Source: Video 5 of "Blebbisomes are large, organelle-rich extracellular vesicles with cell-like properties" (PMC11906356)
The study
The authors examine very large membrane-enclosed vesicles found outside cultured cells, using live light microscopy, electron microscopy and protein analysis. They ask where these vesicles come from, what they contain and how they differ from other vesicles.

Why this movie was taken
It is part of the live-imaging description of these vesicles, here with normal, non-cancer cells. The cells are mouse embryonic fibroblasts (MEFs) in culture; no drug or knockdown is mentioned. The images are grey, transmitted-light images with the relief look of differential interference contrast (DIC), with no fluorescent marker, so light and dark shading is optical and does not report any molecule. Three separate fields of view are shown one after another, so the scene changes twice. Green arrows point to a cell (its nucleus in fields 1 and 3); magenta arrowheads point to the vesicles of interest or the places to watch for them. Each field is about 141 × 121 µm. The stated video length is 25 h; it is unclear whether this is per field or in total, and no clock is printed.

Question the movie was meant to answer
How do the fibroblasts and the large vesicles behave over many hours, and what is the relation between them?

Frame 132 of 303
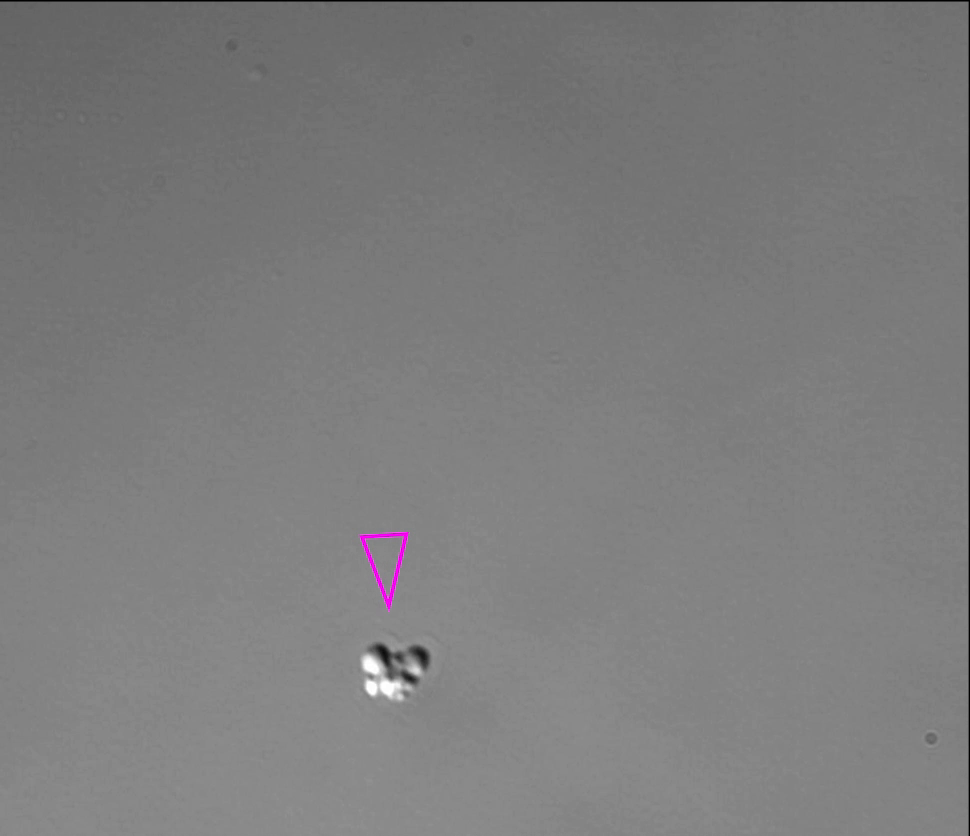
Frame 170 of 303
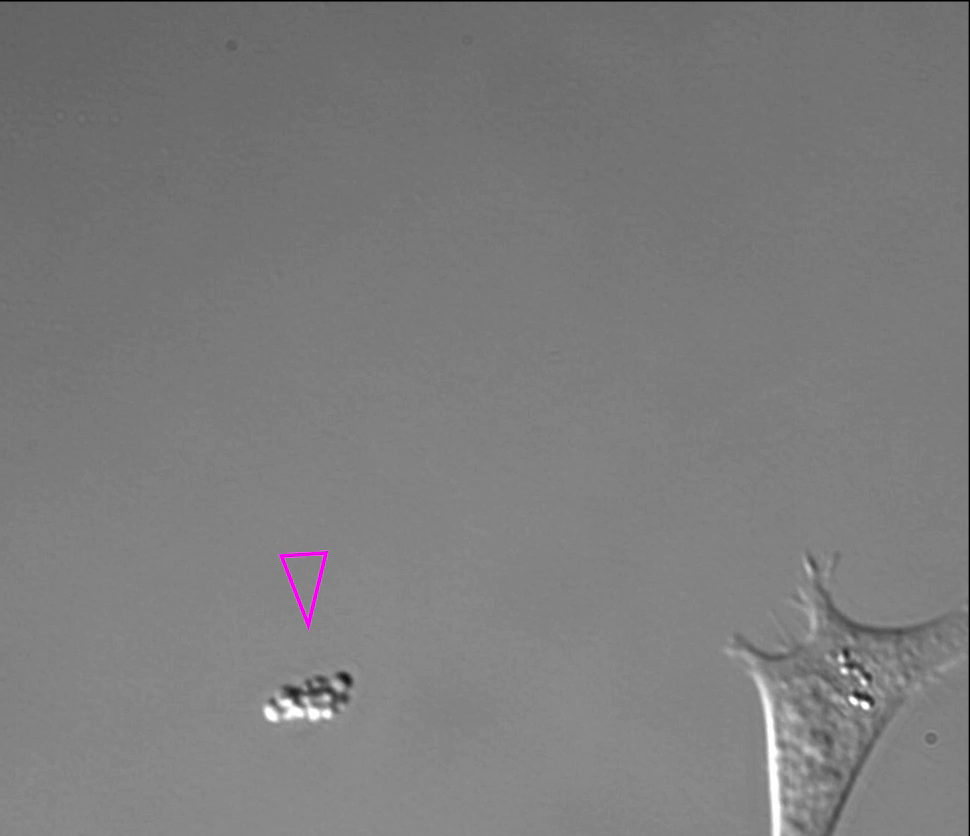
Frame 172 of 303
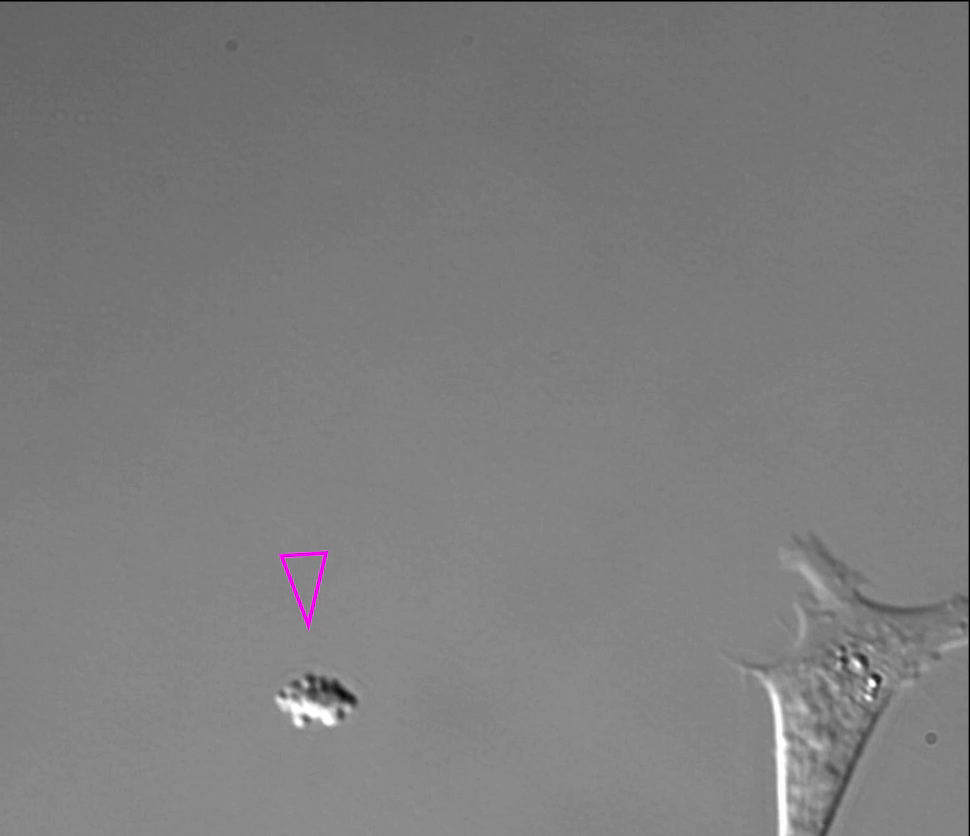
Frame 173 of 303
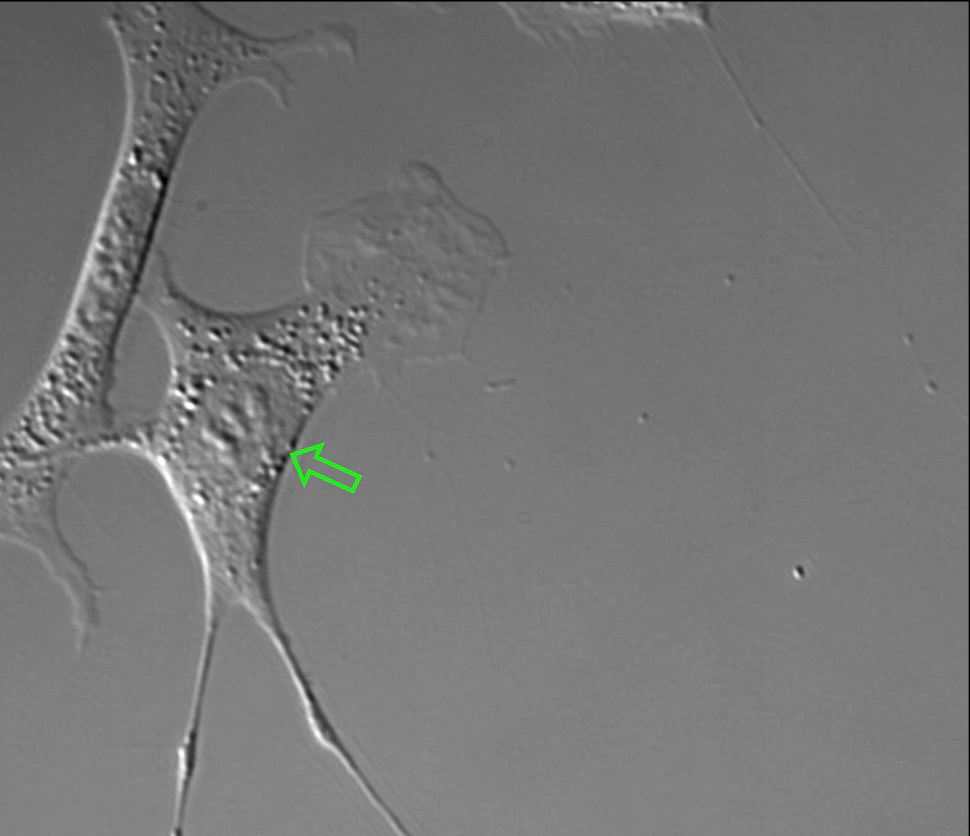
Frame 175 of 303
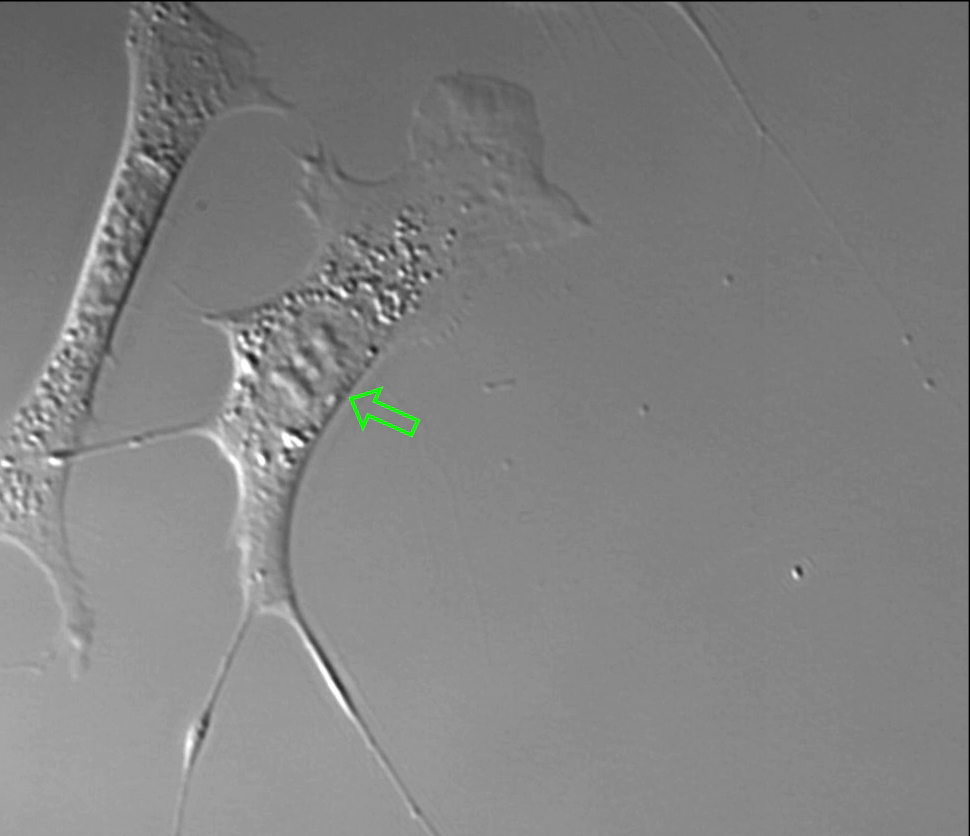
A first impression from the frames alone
A detached body without cell contact polarises, stretches and relocates like a tiny crawling cell. Seen: the vesicle goes from a compact body of about 10 µm to an elongated one, then by frame 156 to a dumbbell of about 21 µm. One end of the dumbbell is smooth and flat, the middle is a thin arm, and the other end is knobbed. The body then shortens and rounds up about 12-13 µm from where it was. A fixed speck stays put and no cell touches it. Established: anucleate fragments of other cell types can crawl using actomyosin. Inference: the smooth/knobbed asymmetry suggests a protrusive front and a contractile rear, so the body may keep a working cytoskeleton, an energy supply and substrate adhesions. Movement may partly reverse between frames 139 and 147, so it is not clearly persistent. This may overlap with the source study's own theme.

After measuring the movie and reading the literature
Isolated blebbing vesicle moves in stretch-and-shorten steps
One blebbing body about 10 micrometres wide, with no cell in visible contact, twice stretched out to the left within about two or three movie frames and once partly back to the right, and ended about 12 micrometres from where it began this phase.

In field 2 of Video 5 a lobed, blebbing body about 10 µm across lies alone on the dish. For its first 50 frames it stays round (aspect ratio 1.24, 61±4 µm2) while drifting about 6 µm. At frames 133-136 its left end shoots out 14 µm while the right end moves 3 µm, and the body doubles in length. It shortens, stretches about 5 µm back to the right at frames 146-147, and at frames 154-156 sends its left end out another 11 µm, giving a dumbbell nearly 22 µm long. By frame 172 it is compact again, 12.1 µm from its place at frame 132. The first reader's description is correct, including the suspected reversal.

What moves it is untested: this movie has no actin, myosin, adhesion or DNA label and no inhibitor. Seen is that the ends move unequally, reference specks stay put, and no thread or cell visibly touches the body. This makes drift or flow unlikely and self-powered movement with some foothold the best reading, at about 72%. A fibre below DIC contrast, or a small nucleated cell, is not excluded.

The picture of a tiny crawling cell with a lasting front and rear is not supported. Of three rapid elongations, two go left and one right. The smooth, flat end lasts one or two frames. Extended ends pull partly back, and some drift occurs without elongation.

Nor is it general. Of six isolated bodies measured, two travelled more than 5 µm: this one, and a freshly shed vesicle in field 3 that went 20 µm, lengthening and rounding in turn. The latter followed a residual fibre, which may have guided or pulled it; without a visible fibre the count is one of five. In field 1 a body lengthened and rounded but moved only 1.1 µm. Bodies in Videos 2, 3 and 13 moved less than 1 µm net, although Videos 2 and 13 are short. In Video 8, four of nine bodies shifted 6-10 µm, but they are crowded and touching.

The source paper already states that blebbisomes are motile independently of cells and credits ATP from their mitochondria. In what I read it gives no track or mode of movement, and the figures opened show none. Two later reviews repeat the claim. Migration of nucleus-free fibroblasts is established, as reviewed in PMC12341899. What remains new is a description of how one body moved; the interest is modest.

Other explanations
1. Flow, stage drift or jitter: about 4%. Against: unequal ends, shape change, stable specks.
2. Pulled by, or sliding on, a fibre or cell process below DIC contrast: about 12%. None seen in field 2, but not excluded; in field 3 a fibre lies along the path, so pulling or guidance is a strong rival there.
3. A small nucleated or dying cell, or an apoptotic fragment: about 9%. The body is present from the first frame of field 2, so origin and lack of nucleus are not shown. Its area lies within the paper's range for other cell lines, and it blebs to the end.
4. Two touching bodies giving a false dumbbell: about 3%. Two fragments do join in field 1 at frames 52-58, but field 2 shows one connected body in the frames viewed.

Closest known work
NEAREST, opened: PMC11906356 (source). Same objects and the same claim of cell-independent motility; left as new is only the description of how one MEF body moved: two leftward and one rightward rapid stretch with shortening between.
PMC12540046 (opened): repeats motility without a tether; no mode of travel in the passages read.
PMC12905855 (opened): repeats independent motility.
PMC12341899 (opened): enucleated Amoeba proteus migrate; reviews work in which fibroblast and endothelial cytoplasts polarise and migrate on flat surfaces. Same principle; those are whole enucleated cells, not shed vesicles.
PMC4552846 (abstract only): anucleate fragments of Dictyostelium and leukocytes bleb.
PMC5206284 (abstract only): model of lamellipodial fragments switching between nonmoving and polarised states.
From memory, not tested: Albrecht-Buehler's 1980 work on autonomous movements of fibroblast fragments, likely the closest precedent; not returned by the search.

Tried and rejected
Stage drift and flow: rejected. Visible tether or contacting cell in field 2: none found. Persistent crawling with a stable front and rear: not supported (rightward stretch at 146-147; smooth end 1-2 frames). Displacement beginning only at frame 132: wrong, slow drift precedes it. Elongation always giving travel: rejected by field 1 (1.1 µm net). Field 3 travel as a tracking jump: rejected by a per-frame check. A check returned nothing and was rerun as a check. Video 8's elongated body (median 24.6 µm, net 10.2 µm) touches others; median steps of 0.00 µm in Videos 8 and 13 suggest repeated frames, so step sizes there are not usable. Videos 2 (15 min) and 13 (75 min) are too short to rule out slow travel; Video 3 (10.4 h) is the fair negative, although a cell touches the body midway. Literature searches for shed motile fragments gave no direct match.

